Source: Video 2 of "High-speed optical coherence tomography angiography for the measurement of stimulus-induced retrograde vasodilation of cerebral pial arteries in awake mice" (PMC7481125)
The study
The authors image the cortical surface of male C57BL/6N mice through a chronic cranial window over the right barrel cortex, using label-free optical coherence tomography (OCT) and OCT angiography (OCTA), to measure pial artery diameter around whisker stimulation.

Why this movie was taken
It shows cross-sections (B-scans) acquired continuously at one location, in a head-fixed mouse, probably awake and resting. (a) Camera view of the window; the red line is probably the scan position; scale bar 500 µm. (b) OCT intensity. (c) OCTA, computed as decorrelation between neighbouring B-scans, so bright means the signal changed between scans. Labels mark arachnoid mater, subarachnoid space and pia mater; scale bars 200 µm. The arrows are not explained. The printed clock runs 0.00 to 8.94 s, about 0.06 s per frame; the study's inter-B-scan interval was 1.66 ms. Whether a whisker stimulus is given here is not stated.

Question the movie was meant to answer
At a fixed location, how does the OCT signal vary over time, where does OCTA signal appear, and is there motion artifact?

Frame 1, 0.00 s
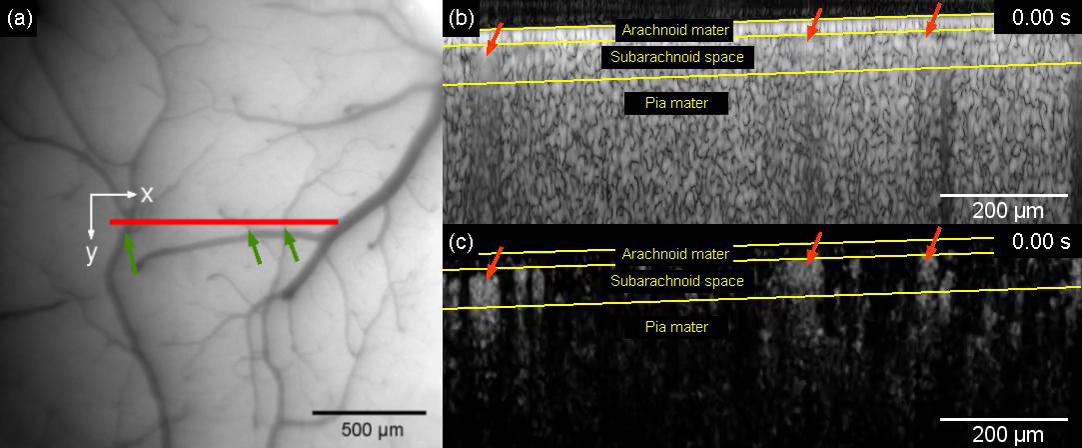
Blood is flowing through pial vessels on the barrel cortex at the start of the recording. These vessels lie in the subarachnoid space, between arachnoid and pia, and the arteries among them feed arterioles that dive into the cortex. Smooth muscle in the arterial wall sets the diameter. In other work, active neurons and their neighbours relax this muscle, and dilation spreads upstream to the pial arteries, probably largely through electrically coupled endothelium. The study measures that retrograde response; this clip first asks what a fixed section shows over time, and no stimulus is indicated.

Tumbling, moving red cells rearrange the scattered light within milliseconds, so OCTA picks out flow without a dye. Here decorrelation is concentrated in patches in the subarachnoid space, including those at the three arrows, which probably mark vessels crossing the scan line. The arachnoid scatters strongly in the intensity image yet is nearly dark in OCTA, as expected of stationary tissue, so bulk brain motion is small at this instant. Signal trailing below the patches into the pia and cortex is probably largely light multiply scattered by the overlying blood, though cortical microvessels may contribute. One frame cannot show whether any vessel is dilating or constricting.

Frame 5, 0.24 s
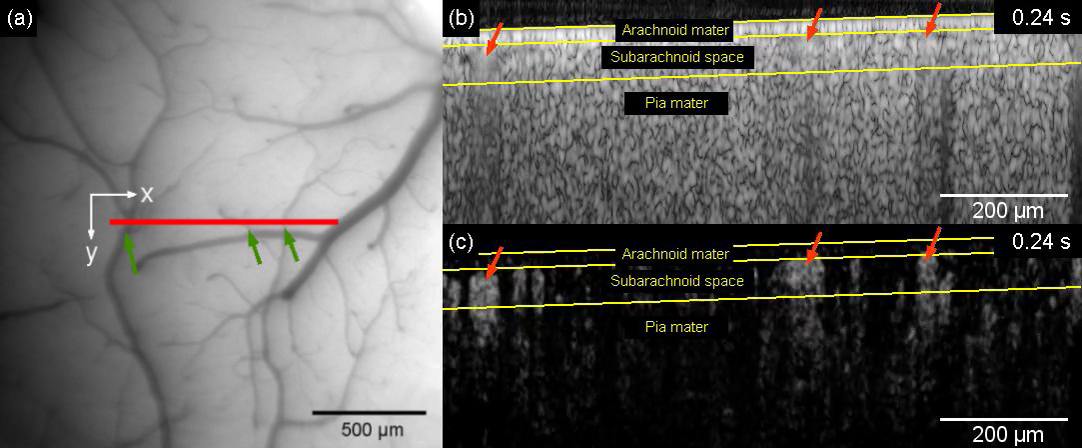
Blood keeps flowing through the same pial vessels, and none visibly changes calibre. At the middle arrow the decorrelating patch keeps its domed outline and width from frame to frame while its interior grain reshuffles, as expected when each pass catches a new arrangement of red cells inside a wall that holds still. The slight brightening there at 0.24 s is within this flicker, so it is not evidence of faster flow.

An awake mouse's heart typically beats around 10 times a second, so this interval probably spans two or three beats. Any pulsatile wall movement is too small to see here, and frames 0.06 s apart sample it poorly. Smooth muscle relaxation usually takes several tenths of a second or more to widen an artery, so a steady calibre is unsurprising. The arachnoid stays nearly dark in OCTA, arguing against bulk brain motion in these frames. Most deep signal still lies beneath the vessels, supporting the multiple-scattering explanation.

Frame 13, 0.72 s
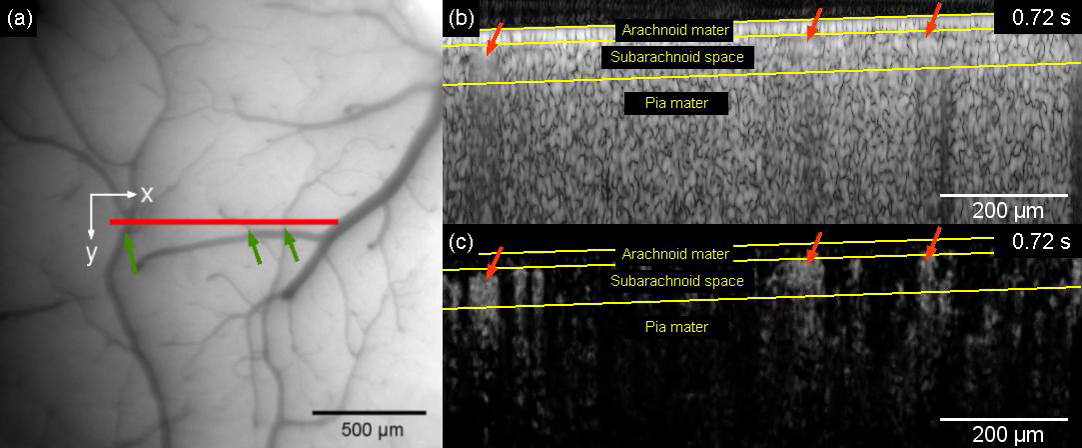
The pial vessels keep carrying blood at steady calibre for another half second, probably about five heartbeats. Decorrelation at the middle arrow varies by only a few per cent between frames and shows no trend, while the main strand at the right arrow is dim at 0.72 s, as it already was at 0.00 s. Both keep nearly the same edges, so neither vessel has clearly dilated or constricted. Bulk brain motion would tend to raise decorrelation everywhere together, so these separate, short-lived fluctuations fit local reshuffling of red cells better. They do not establish a shift of flow between vessels, because decorrelation also depends on flow angle and red cell density and can saturate at high speed.

The surrounding tissue adds firmer evidence of stillness: its speckle grain in the intensity image is almost unchanged across the interval, so the cortex has barely shifted within this plane. The dark column below the right vessel also persists, probably a shadow cast by red cells scattering and absorbing light.

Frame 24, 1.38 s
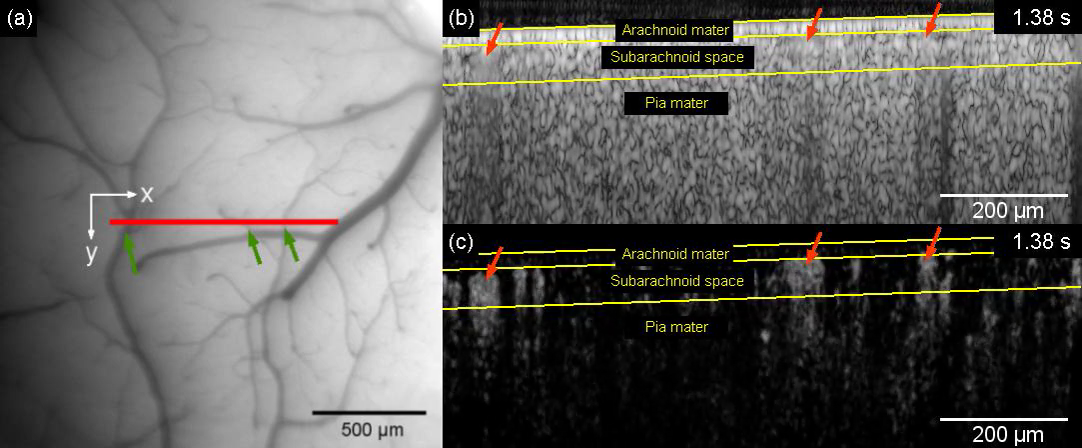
The pial vessels still carry blood without a visible change of calibre, now over 1.38 s in total. The vessel at the right arrow, dim at 0.72 s, is bright again one displayed frame later, at 0.78 s, and goes on varying between nearly the same edges through 1.38 s. Such a brief dip supports reshuffling red cells, possibly with some heartbeat-related variation in speed, over a lasting loss of flow. No slow, one-directional widening of the kind smooth muscle relaxation would produce has appeared.

Signal beneath the pia is less steady: grains come and go, yet some return in the same column between and beside the arrowed vessels. A few may therefore be cortical microvessels, where red cells pass one at a time and decorrelation is intermittent, although scattered light from blood above and noise remain alternatives. The arachnoid stays nearly dark in OCTA and the tissue speckle holds its pattern, so bulk brain motion is still slight.

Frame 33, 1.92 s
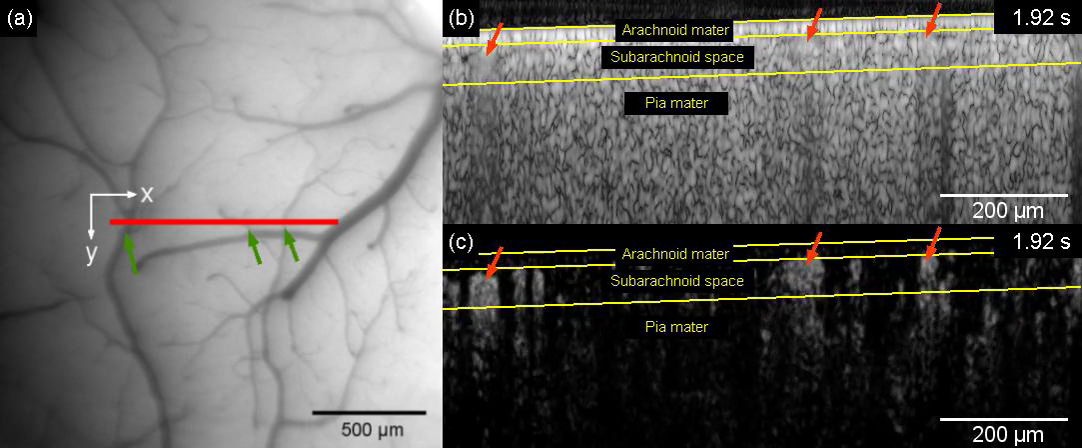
The pial vessels keep their calibre for another half second, so by 1.92 s roughly 20 heartbeats have probably passed without visible dilation or constriction. The domed patch at the middle arrow and the narrower one at the right arrow flicker inside nearly the same edges, consistent with red cells streaming past walls held at steady smooth muscle tone.

Just beyond the right vessel and below the pia, a small cluster of decorrelation recurs at nearly the same depth through most of the interval. That persistence argues against random noise and strengthens the case for a perfused cortical microvessel, but weaker signal lies above it, so light scattered by overlying blood remains possible. The arachnoid stays nearly dark in OCTA and the tissue speckle barely changes, giving no sign of a bulk shift of the brain.

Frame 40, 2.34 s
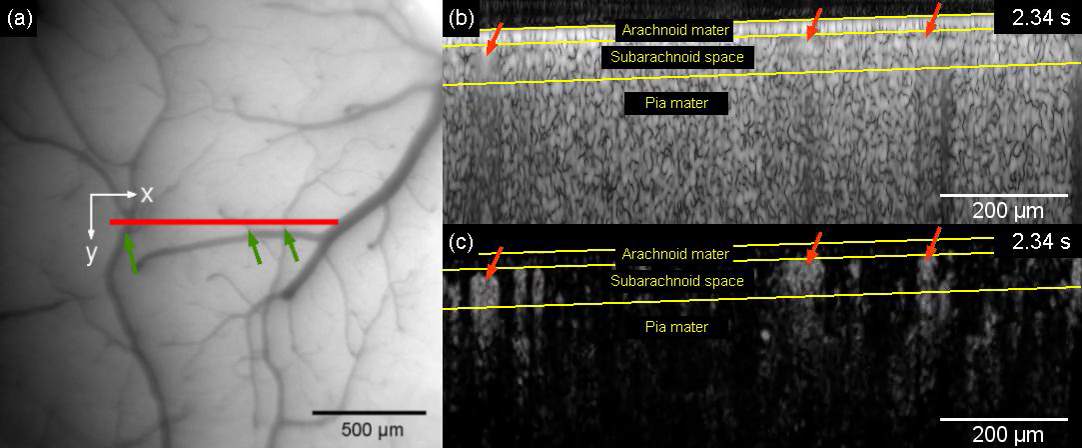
The pial vessels go on carrying blood without visible dilation or constriction, as the patches at all three arrows flicker within nearly the same side edges through 2.34 s. Earlier remarks on steady calibre really apply to vessel width, because decorrelation at the right arrow runs on past the pia and hides the lower wall. Steady width does not mean the smooth muscle is inactive: in other work, arterioles of awake mice slowly oscillate in diameter at around 0.1 Hz (PMC12096159), and 2.34 s covers only about a quarter of such a cycle.

The small cluster beyond the right vessel is brightest near 2.04 s and otherwise flickers in the same place, which suits intermittent red cell passage in a microvessel but also fluctuating scattered light. A compact grain below the pia, beside the middle vessel, flashes at one fixed spot around 2.10 to 2.16 s and again at 2.34 s. Repeated flashes at one spot make a passing noise grain less likely, but a single spot does not identify a vessel. The nearly dark arachnoid and stable tissue speckle still show no bulk motion.

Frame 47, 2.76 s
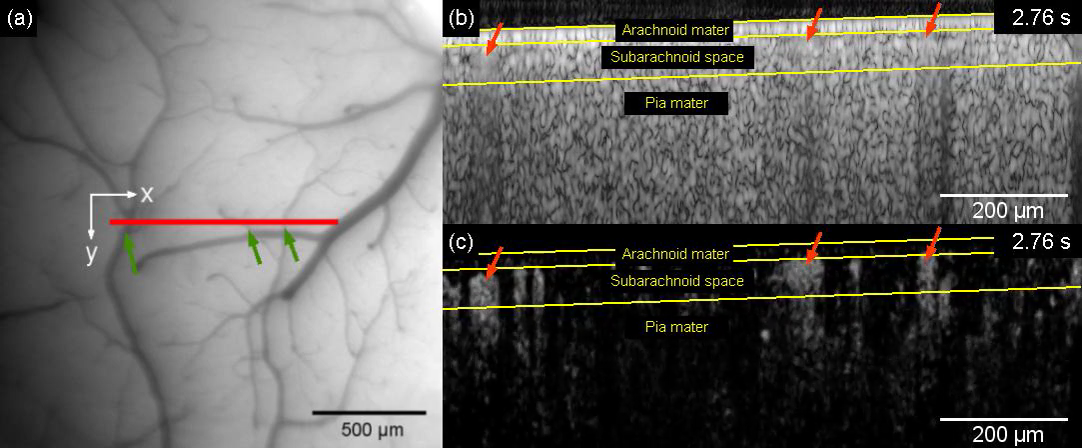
Blood keeps flowing through the pial vessels at steady width, and nothing between 2.34 and 2.76 s amounts to a vasomotor event. Decorrelation at the middle arrow fills the same domed area throughout, while the right arrow's signal brightens and dims without its side edges moving steadily in or out.

A narrow streak between these two vessels, within the subarachnoid space, persists in the same place throughout. It probably marks a smaller pial vessel. Its deeper signal is much more variable, which suits scattered light beneath it, although intermittent red cell passage in a cortical microvessel could look similar.

The compact grain beside the middle vessel dims after 2.34 s and flashes again at 2.76 s in the same place, about as bright as before. Its site is therefore fixed even though its signal is intermittent, as in a microvessel crossing the section, but stationary speckle could also favour one spot. The arachnoid stays nearly dark in OCTA and tissue speckle stays stable, again showing no bulk brain motion.

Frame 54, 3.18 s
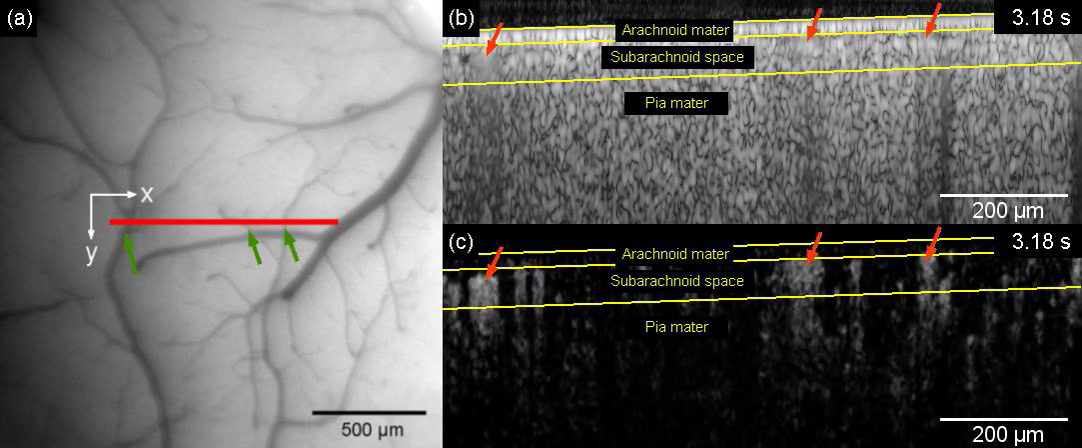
The pial vessels carry on perfusing at steady width through 3.18 s, with no sign of a vasomotor event. Decorrelation at the middle and right arrows varies from frame to frame between nearly fixed side edges, as expected of red cells streaming through vessels whose muscle tone is not visibly changing. This steadiness has a limit: the middle patch is roughly 60 µm wide, so a 10% dilation would add only about 6 µm, close to the size of one speckle grain. A small change in tone could therefore escape notice without averaging.

Below the narrow streak between these vessels, deeper grains flare and fade in the same column while the streak itself persists. That alignment favours light scattered by the overlying blood over a separate cortical microvessel. The compact grain beside the middle vessel has faded, leaving its source unresolved. The arachnoid remains nearly dark in OCTA and tissue speckle is stable, so bulk motion is still not evident.

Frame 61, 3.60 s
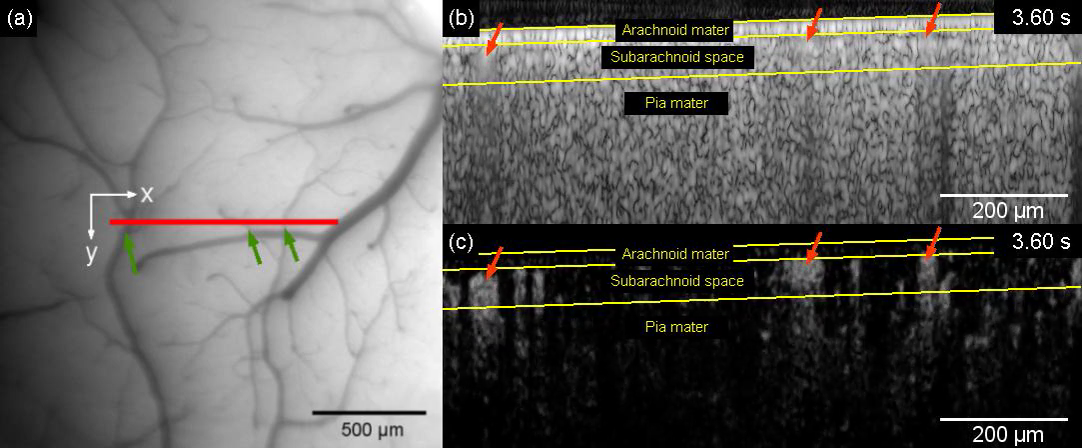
The pial vessels continue to carry blood at steady width, with no visible vasomotor event through 3.60 s. The middle vessel's decorrelation keeps its domed outline, and the narrow streak beside it, probably a smaller pial vessel, also persists, consistent with red cells streaming through vessels of unchanged tone.

The cortex gives a more useful clue this time. Beyond the right vessel, the recurring cluster below the pia shows as a short sideways bar around 3.30 s, becomes less distinct, and shows again at 3.60 s at nearly the same depth. Light scattered by blood above usually makes a vertical tail, so this shape strengthens the case for a microvessel segment lying roughly within the section. Its intermittency would suit red cells passing singly or in small groups, although speckle noise could also break up the signal. The arachnoid stays nearly dark in OCTA and tissue speckle holds its pattern, so bulk motion is an unlikely cause.

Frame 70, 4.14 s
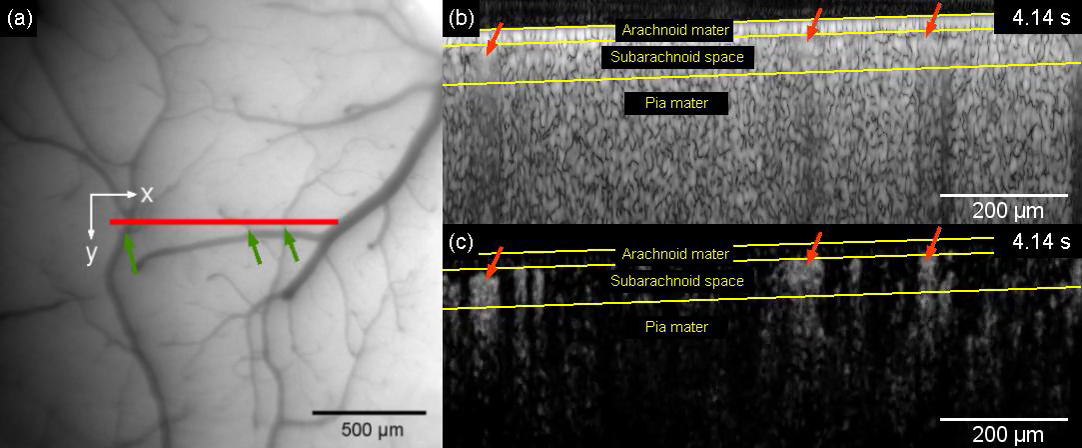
The pial vessels keep perfusing through 4.14 s, with no visible vasomotor event. The arrowed positions in the section match the three arrows along the scan line in the camera view. The left vessel therefore probably corresponds to the larger one at that end, where vessels join close to the line. The middle and right vessels correspond to finer ones; the middle one seems to run obliquely under the line, so its broad patch probably overstates its calibre. Decorrelation at the far end of the section fits the large vessel that the scan line reaches there. Nothing here identifies arteries or veins, so the smooth muscle reasoning in earlier notes applies only to those that are arteries.

Beyond the right vessel, the sideways bar below the pia, with a leg descending from its near end, stays recognisable from 3.78 to 4.14 s at one depth. A fixed microvessel with uneven red cell passage would look like this, although scattered light shaped by stationary speckle remains possible. The arachnoid stays nearly dark in OCTA and tissue speckle is largely stable.

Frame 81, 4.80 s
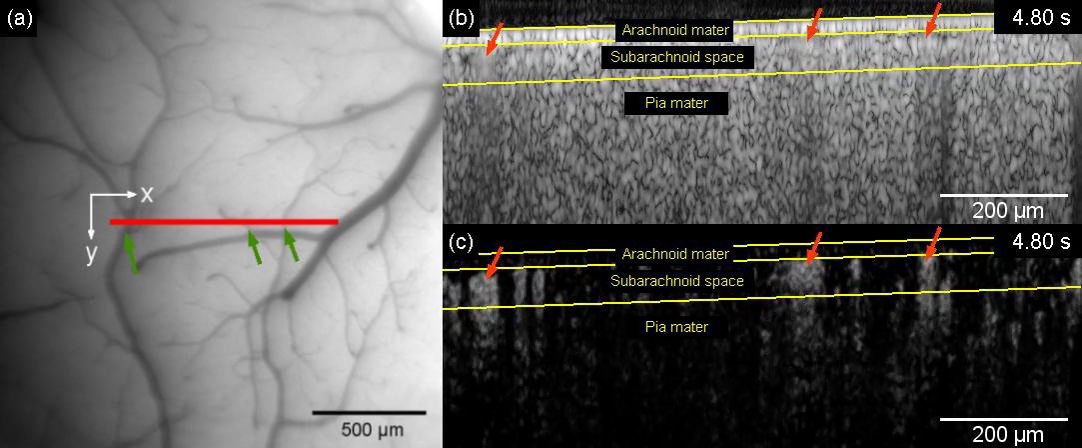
The pial vessels keep carrying blood through 4.80 s, now probably some 45 to 50 heartbeats without an obvious dilation or constriction. At the left arrow, averaging shows a slight change: decorrelation has narrowed from about 45 to 44 µm since the start, too little to assign to smooth muscle. At the right arrow, decorrelation resolves into a main strand and a fainter companion on its far side that begins deeper. Both recur in place with a dark gap between them in the subarachnoid space, so this may be two small vessels side by side, or one vessel whose signal is split by speckle. Two narrow streaks beside the left vessel also persist in the subarachnoid space and probably mark smaller pial vessels.

Beyond the right vessel, the bar below the pia looks like an arch or a slanting trail in single frames and is faint at 4.80 s, yet averaged over a second it keeps one shape and place. The changing outline is therefore flicker along a fixed pattern, which suits a microvessel lit piecemeal or scattered light under stationary speckle. The nearly dark arachnoid argues against fast brain motion.

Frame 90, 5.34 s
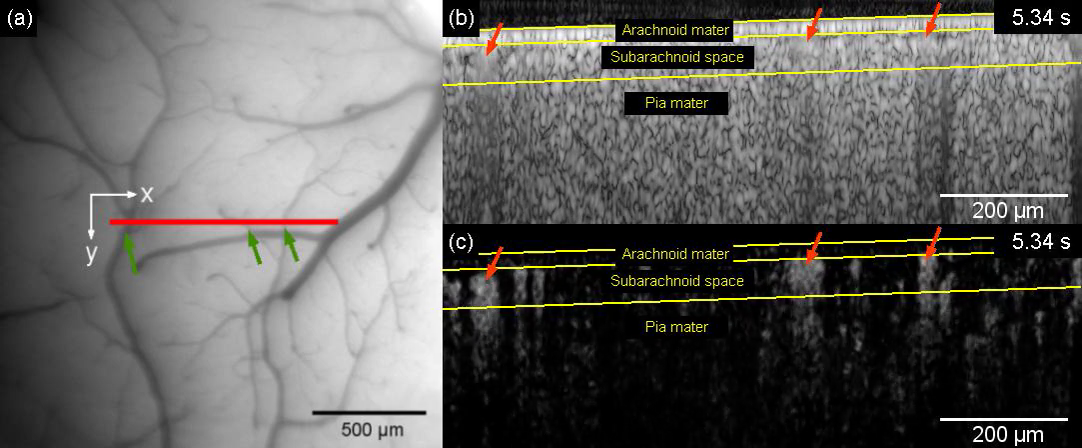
The pial vessels keep carrying blood through 5.34 s, with no obvious vasomotor event. The main strand at the right arrow and its deeper companion flicker separately but stay in place; the companion is dim at 4.98 s and brightest one frame later, at 5.04 s. That suits two neighbouring flow paths, although a speckle-split signal from one vessel remains possible.

Beyond the right vessel, the bar below the pia is back at 4.86 s and is strong at 5.04 s, showing as a bar or as an arch with a descending leg at nearly the same depth through 5.34 s. A curved microvessel lit piecemeal by passing red cells could look like this. However, the stationary tissue speckle could also impose a repeating shape on scattered light or noise. The nearly dark arachnoid shows no fast bulk motion.

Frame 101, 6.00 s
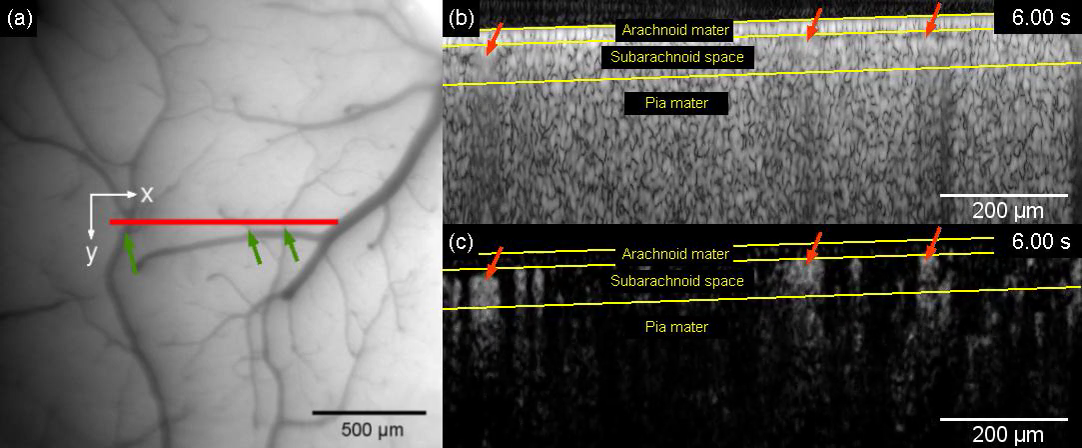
The pial vessels keep carrying blood through 6.00 s, and averaging now shows a slow change at the left arrow: its decorrelation has narrowed from about 45 µm at the start to about 42 µm, mainly along its outer side. The recording spans more than half of a 0.1 Hz vasomotor cycle, so a falling arterial tone cycle, here a constriction, is possible. But the speckle in tissue across the whole section has also slowly changed, most of all recently, and vessels join near this point, so a small drift of the brain through the section could change the width without any change of tone. The middle vessel shows no such trend. At the right arrow the main strand and its companion keep their places with a gap between them.

Beyond the right vessel, the bar and its leg below the pia remain recognisable through 6.00 s at one depth. A fixed microvessel with uneven red cell passage remains plausible, but so does scattered light shaped by stationary speckle. The arachnoid stays nearly dark in OCTA, which excludes fast motion but not slow drift.

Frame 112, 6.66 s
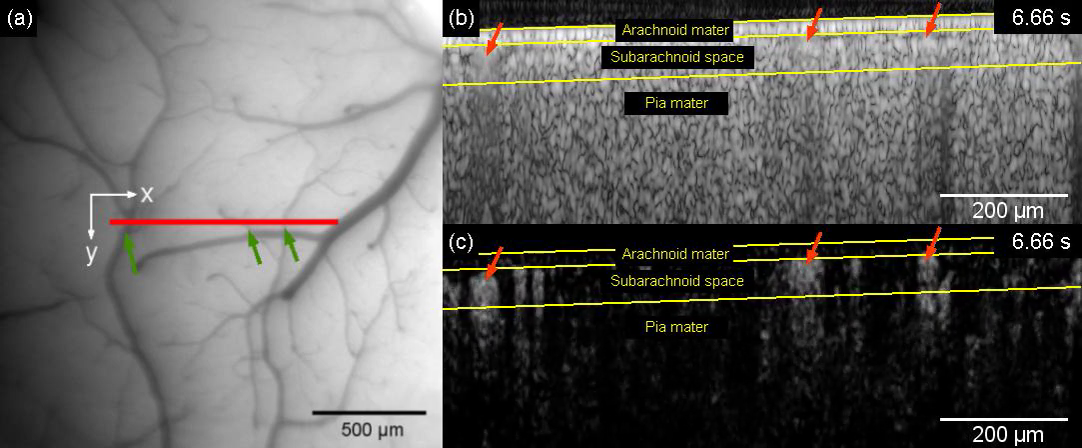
The pial vessels keep carrying blood through 6.66 s. At the left arrow, decorrelation stays at about 42 µm, its narrowest so far, while the tissue speckle departs furthest from its starting pattern. The shared timing makes a slight drift of the section at least as likely as smooth muscle constriction. At the right arrow, the signal around the pia flares in the single frame at 6.66 s, below the main strand, while the strand itself higher in the subarachnoid space is rather dim. The outer edges of the pair stay put, so this fits a new arrangement of red cells and scattered light rather than dilation.

The narrow streak between the middle and right vessels is somewhat weak at 6.54 and 6.66 s, within its usual flicker, so it does not show blood being diverted. The bar below the pia keeps its place through 6.66 s, still with a short descending leg. The vessels vary independently of one another and the arachnoid stays dark, which argues against fast bulk motion.

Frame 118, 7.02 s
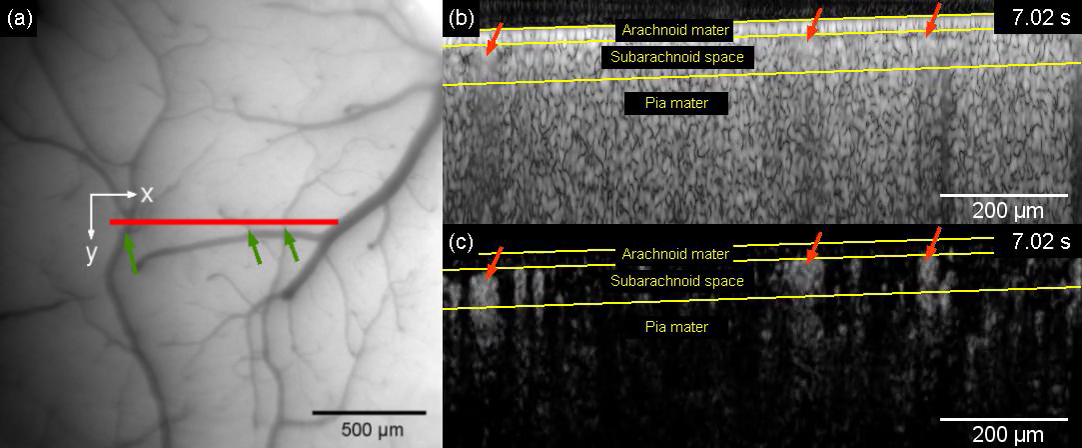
The pial vessels keep carrying blood through 7.02 s, with the left vessel's decorrelation still near 42 µm. The streak between the middle and right vessels is stronger at 6.72 s and weak again at 7.02 s, so it is flickering in place as red cells rearrange, not losing flow. At the right arrow, the main strand and its companion separate and partly merge again between the same outer edges.

Beyond the right vessel, decorrelation below the pia keeps its place and traces a stepped path, clearest at 6.84 and 6.96 s and still plain at 7.02 s: a segment descending from nearer the pia, a short sideways bar, then a deeper tail. A bent cortical microvessel could explain the bar, arch and slanting trail seen earlier as parts lit by intermittent red cell passage. The tail could still be scattered light, and stationary speckle could shape the whole pattern. The arachnoid stays nearly dark in OCTA, giving no sign of fast bulk motion.

